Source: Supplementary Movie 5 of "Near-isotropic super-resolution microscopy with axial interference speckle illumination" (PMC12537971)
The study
The authors place a silver mirror above the sample in a speckle-illumination fluorescence microscope, so that light interferes along the optical axis. They reconstruct images from the speckle-driven intensity fluctuations (AXIS-SIM) and test the method on beads, fixed cells and live cells.

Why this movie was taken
It is the time-lapse test in live cells, after static 3D imaging of lysosomes. Live U2OS human osteosarcoma cells are stained for lysosomes (LysoTracker Deep Red according to the Methods); no experimental treatment is described. Orange is a display colour for lysosome fluorescence intensity. A single focal plane is shown, not a projection. Two panels show the same field: left, "Deconvolved DL" (diffraction-limited dynamic speckle image after Richardson-Lucy deconvolution); right, "AXIS-SIM". There are 15 time points at 2.0-s intervals, with a printed clock from 2.0 to 30.0 s. Scale bar 5 µm.

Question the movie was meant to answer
How are lysosomes distributed in this plane, what do they do over 30 s, and how do they appear in each of the two reconstructions?

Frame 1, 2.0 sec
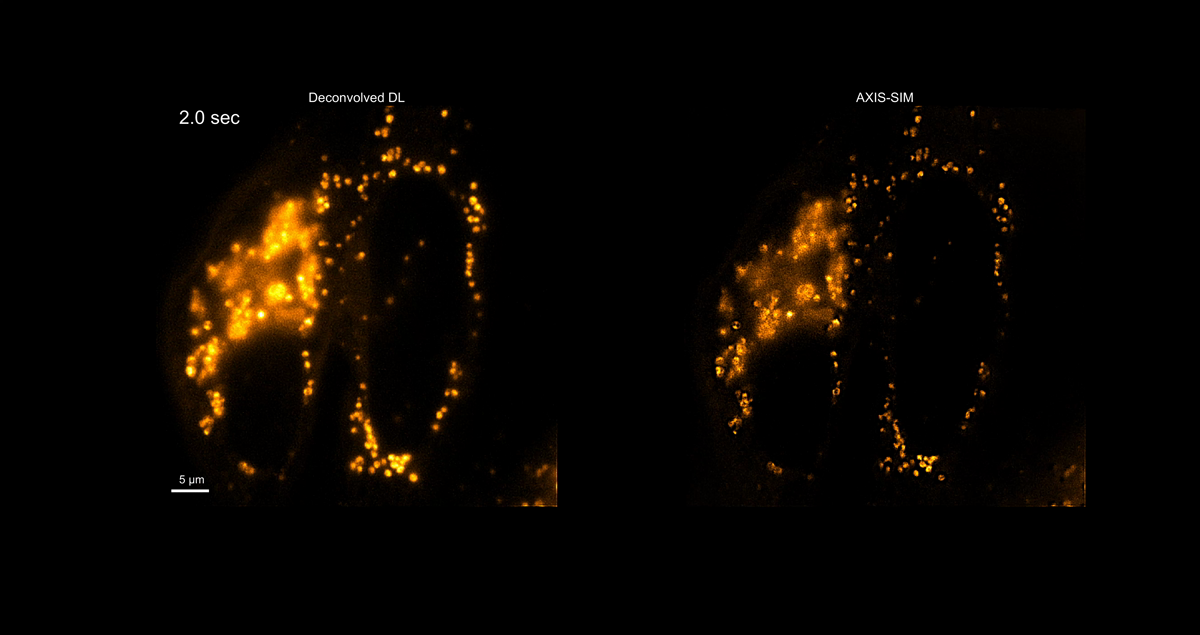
Lysosomes are the acidic digestive compartments of these U2OS cells. Their V-ATPase pumps protons inward, and LysoTracker, a weak base, becomes protonated and trapped, so signal reports acidic lumens, probably including some late endosomes. In other cells, dynein carries lysosomes along microtubules toward the perinuclear centre and kinesins carry them outward, with pauses, tethering to the ER and brief contacts or fusions between. The movie asks how much of this can be followed in one plane over 30 s.

At 2 s, lysosomes line two large oval dark regions, almost certainly the unlabelled nuclei of neighbouring cells; a third cell probably enters at the lower corner. Around the more elongated nucleus they sit singly or in short files, with a cluster at its lower pole. The other cell packs most of its lysosomes into a dense mass to one side of its nucleus, perhaps around the microtubule-organizing centre, where haze suggests lysosomes above and below focus. The few faint spots within the elongated nucleus's outline are probably lysosomes over or under it.

The deconvolved image shows mostly filled spots, whereas AXIS-SIM separates neighbours and shows many as rings with dim centres. This could reflect dye excluded from the lumenal core, but reconstruction can also hollow out small bright objects. One frame cannot show motion.

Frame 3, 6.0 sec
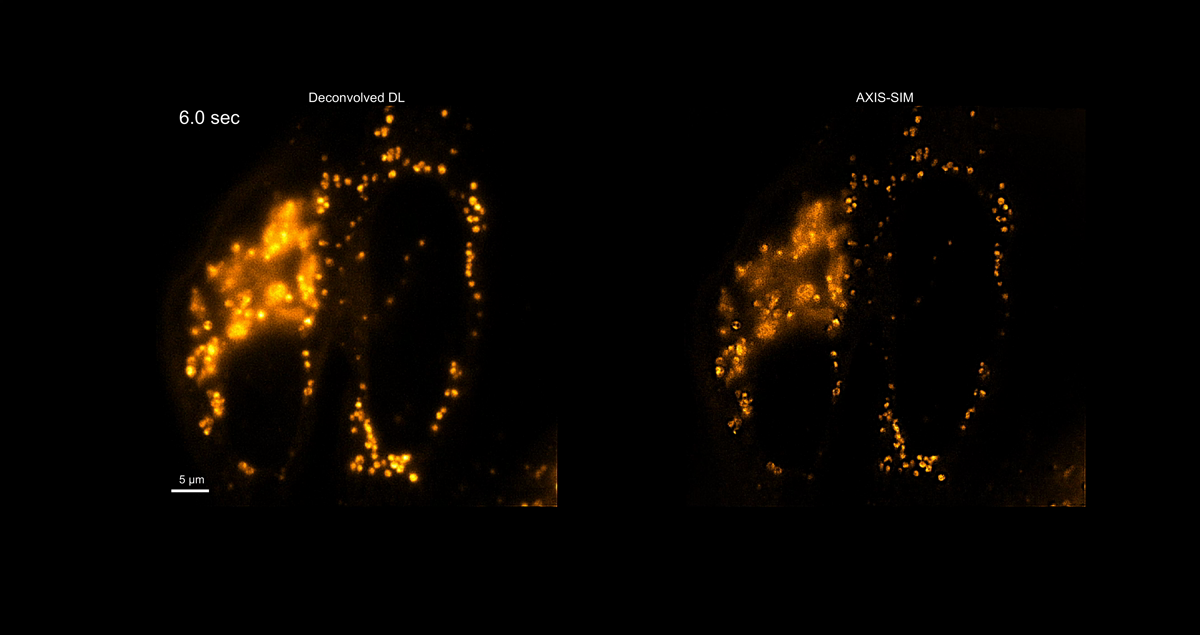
Most lysosomes hold their places over these 4 s, but one is already on the move in a file beside the elongated nucleus. On the side of that nucleus facing away from the neighbouring cell, a lysosome pressed against the third member of a tight file slips about 0.5 µm along the nuclear edge, away from the lower-pole cluster, and draws level with the space below the second member. Both reconstructions show it while the other members stay put, so drift of the cell or stage cannot explain it. A motor pulling along a microtubule beside the file is the likeliest cause, although the pace, near 0.1 µm/s, is far below the median of about 0.6 µm/s measured during active lysosome runs in other cells (PMC3908945). Near the opposite pole, an elongated lysosome also creeps a few tenths of a micrometre.

In the dense mass, a branched set of small lysosomes sits above a rounded clump at both times. The space between them is darker at 4 and 6 s than at 2 s, most clearly in AXIS-SIM, but the members do not visibly move, so this is a change in how well they are resolved rather than a rearrangement. A bright neighbour dims in place, which need not mean loss of acidity.

The many still lysosomes are probably paused, tethered or crowded. In U2OS cells, SNX19 ties endolysosomes to the ER and lowers their motility (PMC8316374).

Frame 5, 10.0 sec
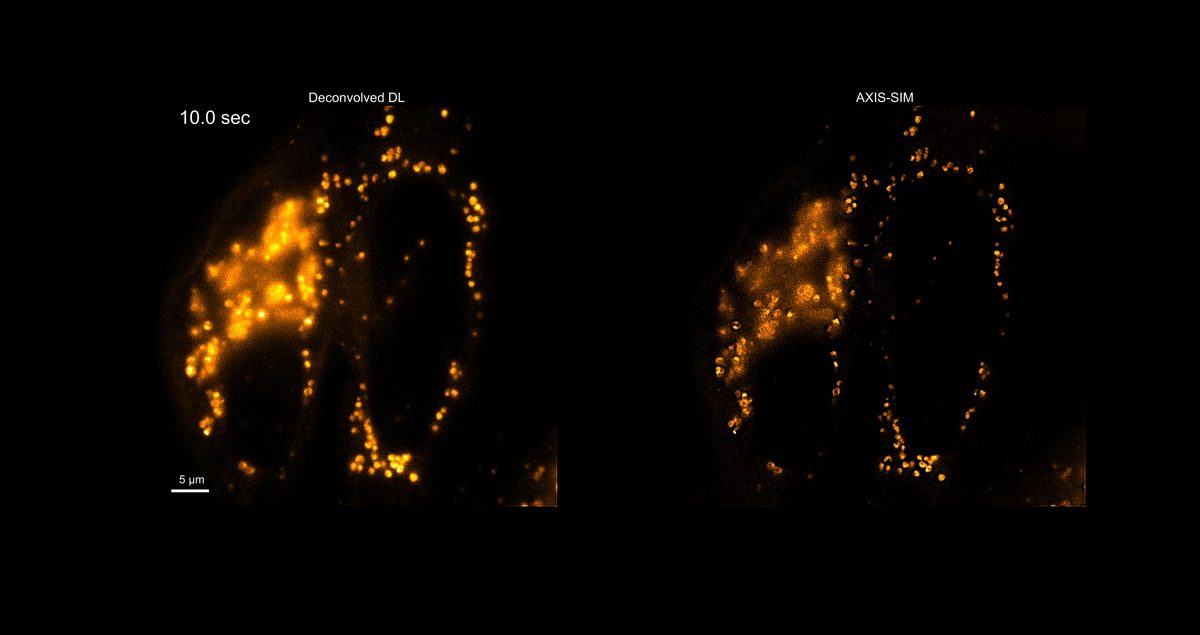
The moving lysosome keeps sliding along its file beside the elongated nucleus, by roughly another 0.3 µm, and by 10 s it lies against the flank of the second member. Its members stay in line as it passes outside them, which suggests it runs on its own track, probably a microtubule along the nuclear edge, instead of being carried with the file. Steady, one-way movement fits slow motor pulling better than random jostling. The elongated lysosome near that pole pauses.

Most other lysosomes stay where they were. The lower-pole cluster and the short chain beside the neighbouring nucleus keep nearly the same spacing, as expected if these lysosomes are tethered, crowded or between runs.

In the dense mass, the branched lysosomes and the clump beneath them remain in the same arrangement. The clump's outline looks more irregular at 10 s, but its position does not change, so nothing here shows its lysosomes separating or joining. A bright lysosome beside this group peaks at 8 s and then dims in place, too briefly to read as a sustained pH change. AXIS-SIM still shows several members as separate rings where the deconvolved image blends them.

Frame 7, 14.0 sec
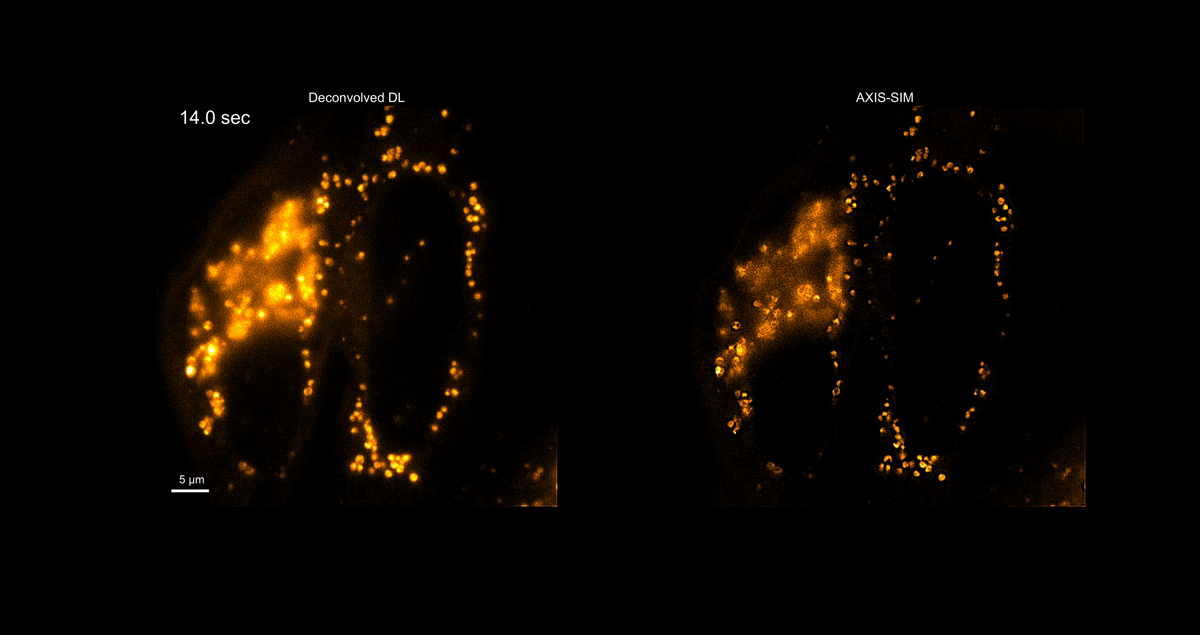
The travelling lysosome draws level with the second member of its file and lies side by side with it at 12 to 14 s, having covered a little over 1 µm since 2 s. It is overtaking its neighbours, so this file's order is not fixed even though its other members hardly move. The elongated lysosome near the same pole also resumes its slow shift along the nuclear edge.

In the other cell the changes are in brightness, not place. At the outer flank of the dense mass, one lysosome brightens through 12 and 14 s in both reconstructions, and by 14 s its bright neighbour some 4 µm away brightens with it. The small pair at the far pole of that nucleus fades over the same interval. Opposite changes in one cell argue against general dye loss or a cell-wide pH shift, and the shared rise of separate lysosomes suggests uneven speckle illumination more than independent changes in each lumen, though a local tilt through focus could also contribute.

The branched lysosomes in the dense mass and the clump beneath them keep their arrangement. The lower-pole cluster also holds its spacing, consistent with tethering or paused motors.

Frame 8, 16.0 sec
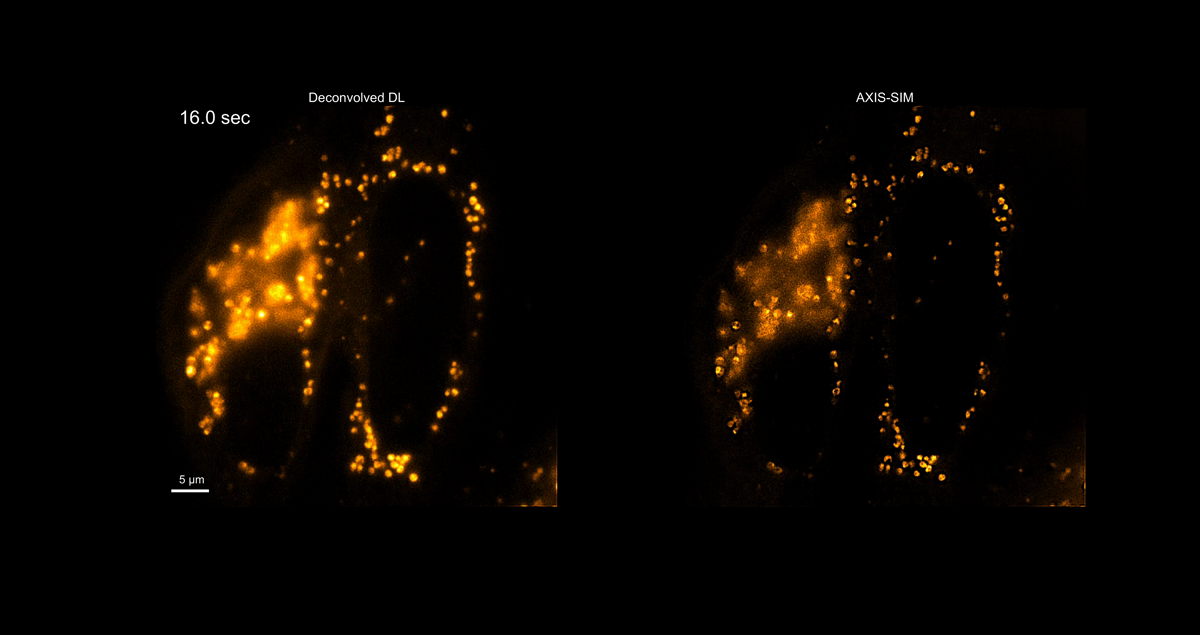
The travelling lysosome moves past the second member of its file, now lying in the space between the second and first members in the deconvolved image. It has kept one direction for 14 s, as slow motor-driven transport would. AXIS-SIM shows it much more faintly at 16 s although the deconvolved image keeps it bright. AXIS-SIM combines many speckle exposures, so a lysosome that moves during them may reconstruct poorly.

The brightness changes of the last few seconds partly reverse, which makes lasting changes in lysosomal acidity unlikely. At the outer flank of the dense mass, both lysosomes that brightened at 14 s dim by 16 s without leaving their places. The faded pair at the far pole of that nucleus regains some signal, and the lysosome beside the branched group is bright again.

In the dense mass, the space between the branched lysosomes and the clump fills with signal in AXIS-SIM, much as at 2 s, but hardly changes in the deconvolved image, and the lysosomes on either side do not move. This is better read as altered contrast than as new contact or fusion. Nearly all other lysosomes hold their places, consistent with tethering or paused motors.

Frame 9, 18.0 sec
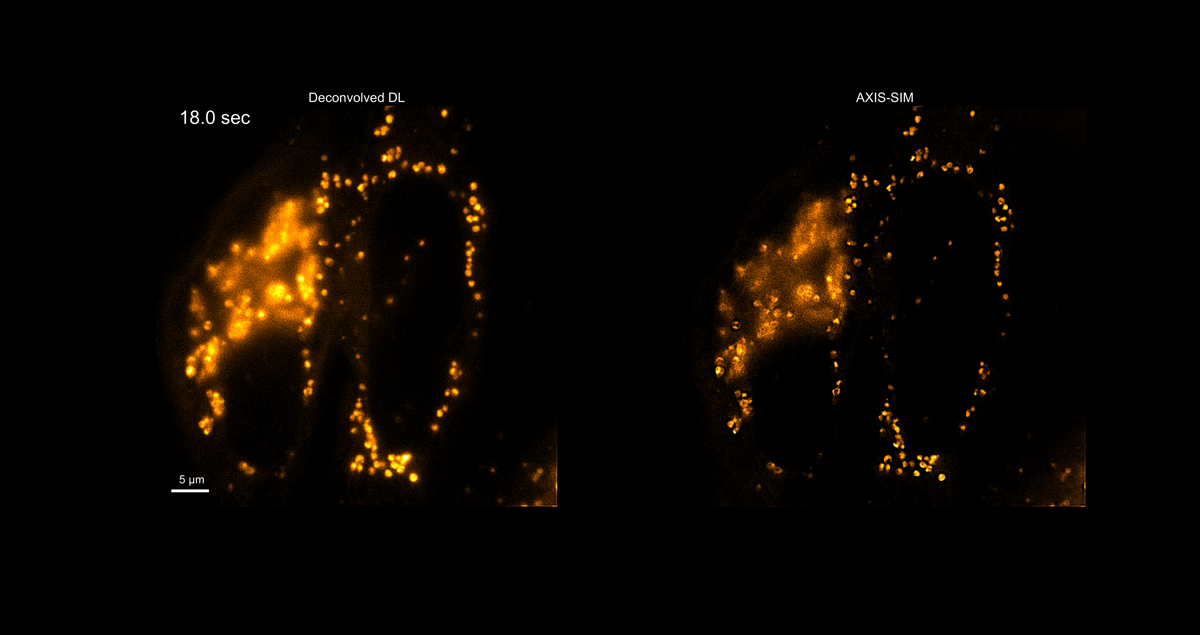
Two lysosomes beside the elongated nucleus continue their slow shifts while almost all the others stay put. The one that has passed the second member of its file now sits near 1.4 µm from where it was at 2 s, and the elongated lysosome near the same pole has crept about 0.6 µm along the nuclear edge. Continued movement in one direction by single lysosomes, next to neighbours that do not move, fits local motor pulling better than flow of the cytoplasm.

In the dense mass, the dark space between the branched lysosomes and the clump is visible again in AXIS-SIM. Neither side has moved, so the lysosomes probably neither joined at 16 s nor separated now; how sharply the gap is resolved changes from frame to frame. Brief exchange between touching lysosomes would go unseen here.

The bright lysosome beside the group dims once more in place, again too briefly to read as pH. AXIS-SIM shows most of the same rings in the same places, as expected if these lysosomes are tethered, crowded or paused.

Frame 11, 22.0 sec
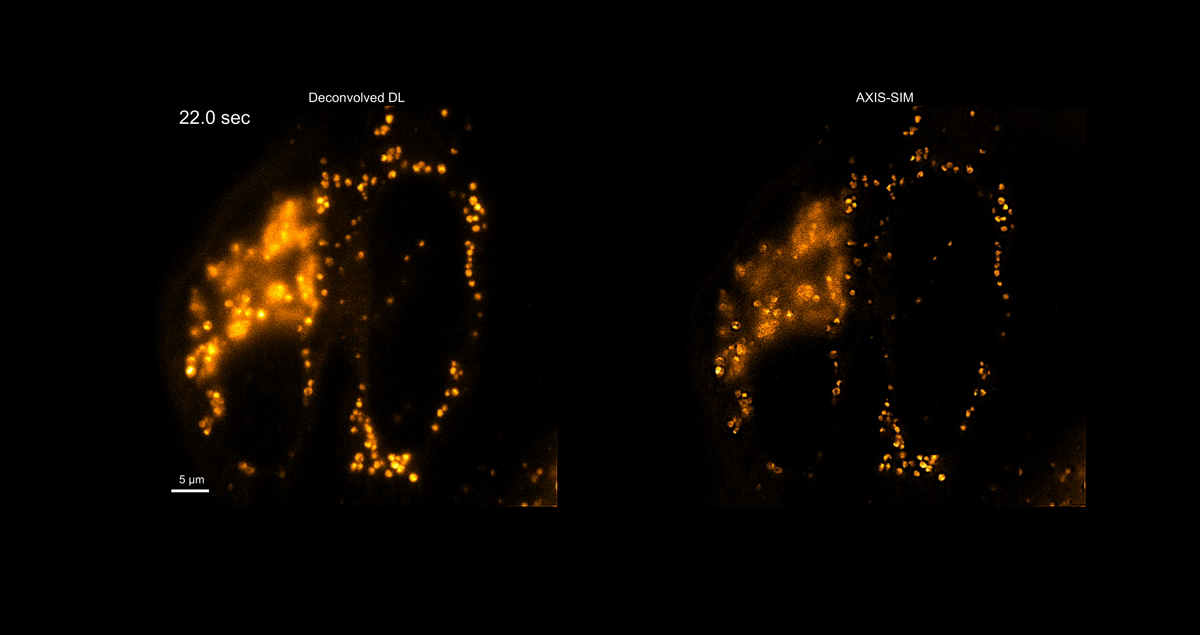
A lysosome that had been still for at least 16 s starts to move. It lies alone beyond the tip of the dense mass, near the border between the two cells, and between 20 and 22 s it shifts about 0.4 µm toward the small cluster at that tip. Both reconstructions show the shift, and the cluster itself stays in place. A pause followed by a directed start is what motor engagement or release of a tether would produce, although neither is labelled here.

In the file beside the elongated nucleus, the travelling lysosome continues past the second member and nears the first. The elongated lysosome near that pole also keeps creeping along the nuclear edge.

The branched lysosomes and the clump in the dense mass keep their layout, with no sign of fusion. The lysosome beside them brightens again in place, so its repeated dimming is not progressive loss of acidity or dye. A ring-shaped lysosome at the outer flank also brightens, while the small cluster farther down that flank dims. Such brief, local changes could come from uneven illumination or slight shifts in focus. Most other lysosomes stay put, probably tethered or with motors paused.

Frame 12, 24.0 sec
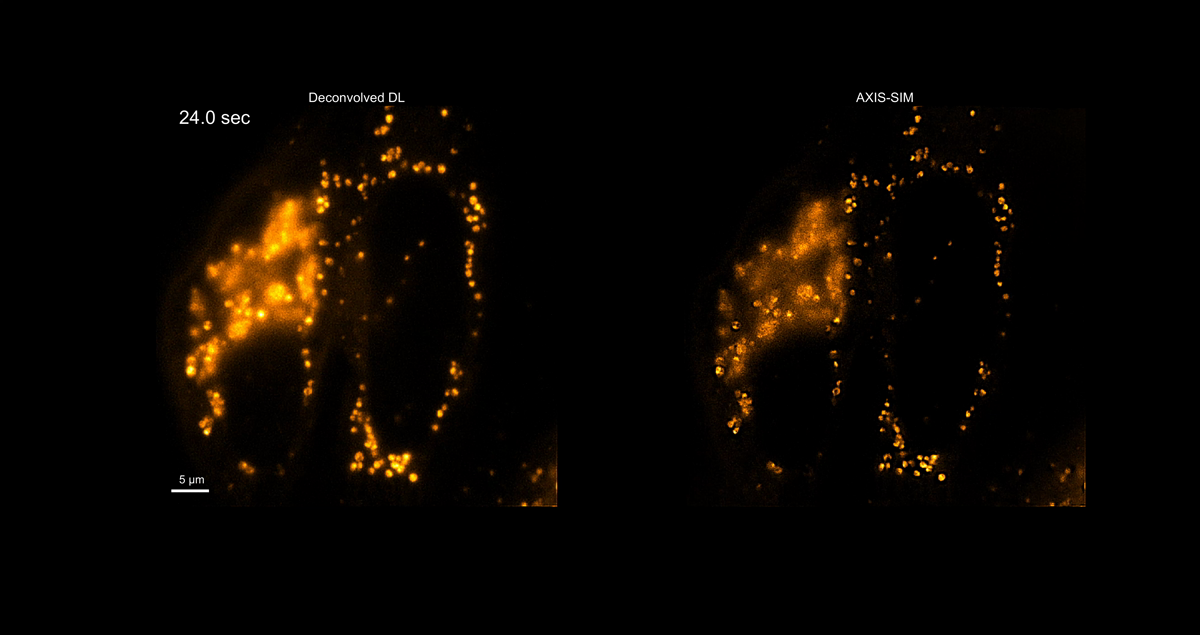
The lone lysosome beyond the tip of the dense mass keeps approaching the small cluster there, another 0.1 to 0.2 µm in 2 s. Its direction has not changed since it started, so this looks like a slow run and not a wobble about a tether. The travelling lysosome in the file beside the elongated nucleus moves on as well and lies just below the first member. Where the file runs into the lower-pole cluster, one chain member begins to fade in both reconstructions, perhaps leaving this plane or moving over a neighbour.

The branched lysosomes and the clump in the dense mass show no visible travel, fusion or division. The ring-shaped lysosome at the outer flank, which brightened at 22 s, dims again in place, whereas the bright lysosome beside the group stays bright in the deconvolved image. Such short reversals say little about lumenal pH. Uneven averaging of the speckle illumination could make lysosomes flicker, and agreement between the panels cannot exclude this if both come from the same raw images.

Most lysosomes along both nuclei keep their places, as tethered or paused ones would.

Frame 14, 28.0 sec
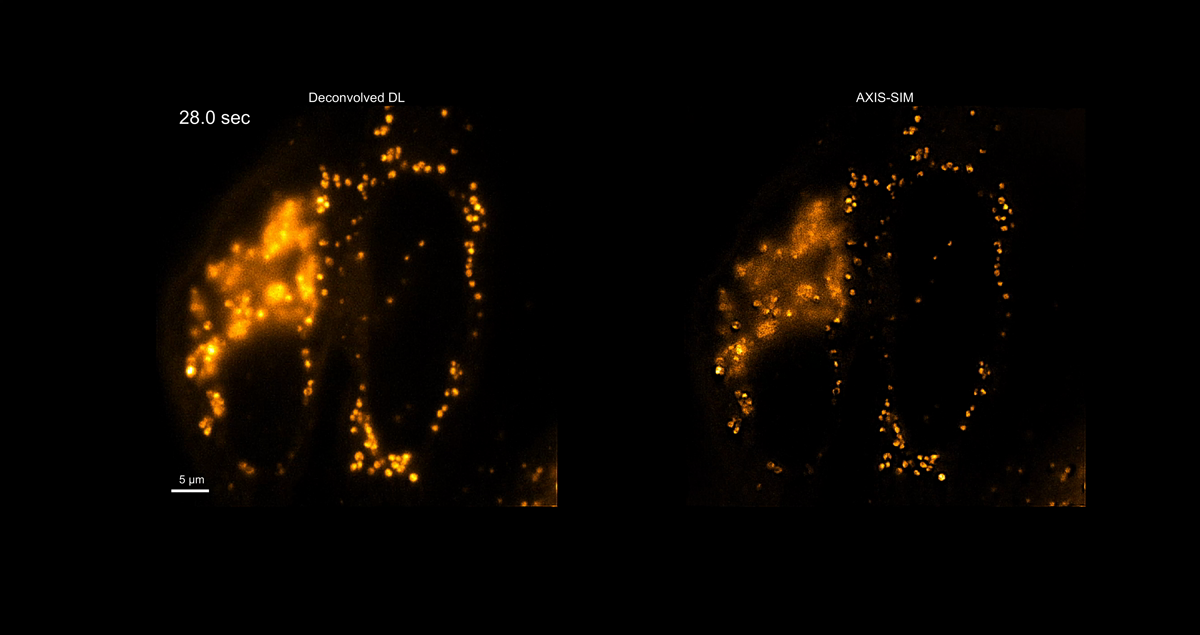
The two moving lysosomes reach close to their neighbours over these 4 s. The lone one near the tip of the dense mass travels another 0.7 to 0.9 µm and almost meets the small cluster; around 26 s AXIS-SIM nearly loses it while the deconvolved image still shows it, elongated along its path. Blurring during the many speckle exposures would explain this better than loss of dye. In the file beside the elongated nucleus, the traveller comes alongside the first member, which shifts slightly outward as if making room.

At the lower pole, the fading chain member is almost gone by 28 s in AXIS-SIM and faint in the deconvolved image. It may have moved out of this plane or in beside its neighbour, and fusion cannot be told from overlap here. Next to it, a small lysosome edges toward a larger arc-shaped one.

In the dense mass, the branched lysosomes, now resembling a small rosette, and the compact clump stay in place. The gap between them looks darker at 28 s, mainly in AXIS-SIM, without clear separation. Two lysosomes at the outer flank brighten together by 28 s while the one beside the rosette dims, which fits patchy illumination or focus and does not show changing acidity.

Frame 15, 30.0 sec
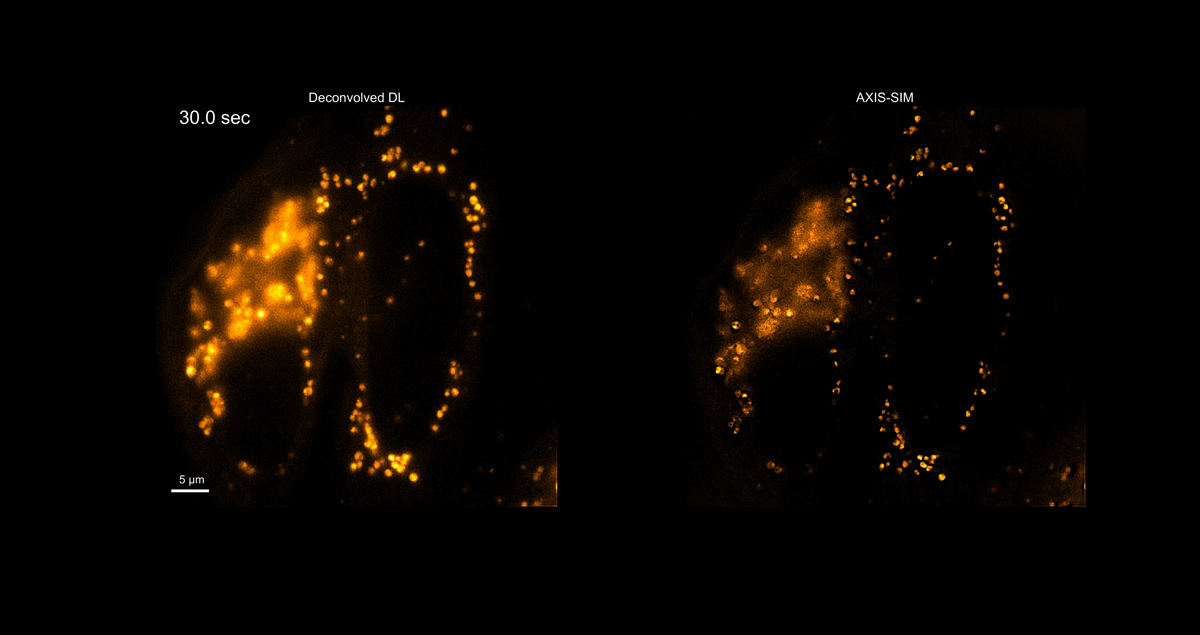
Most lysosomes finish the 30 s where they began, but a few have clearly travelled. The lone lysosome reaches the edge of the small cluster at the tip of the dense mass, about 1.6 µm from its resting place. The traveller in the file beside the elongated nucleus lies side by side with the first member, more than 2 µm from its position at 2 s, so the file's order has changed. The elongated lysosome near that pole has moved about 1 µm. These are slow, short journeys, well below the pace of active runs in other cells, and end beside other lysosomes without visible fusion. Whether they tether or exchange contents there cannot be seen.

In the dense mass, the rosette and clump remain in place; the gap between them brightens again, but nothing shows them moving together.

AXIS-SIM loses about half the signal of the lysosomes farther down the outer flank in this last frame, while the deconvolved image barely changes, so AXIS-SIM brightness alone does not report dye content. It still resolves neighbours and persistent rings. The largest rings also have faintly dim centres in the deconvolved image, which favours a dye-poor core without proving it, since deconvolution can also hollow objects. Faster excursions within 2 s, or travel out of plane, could have been missed.

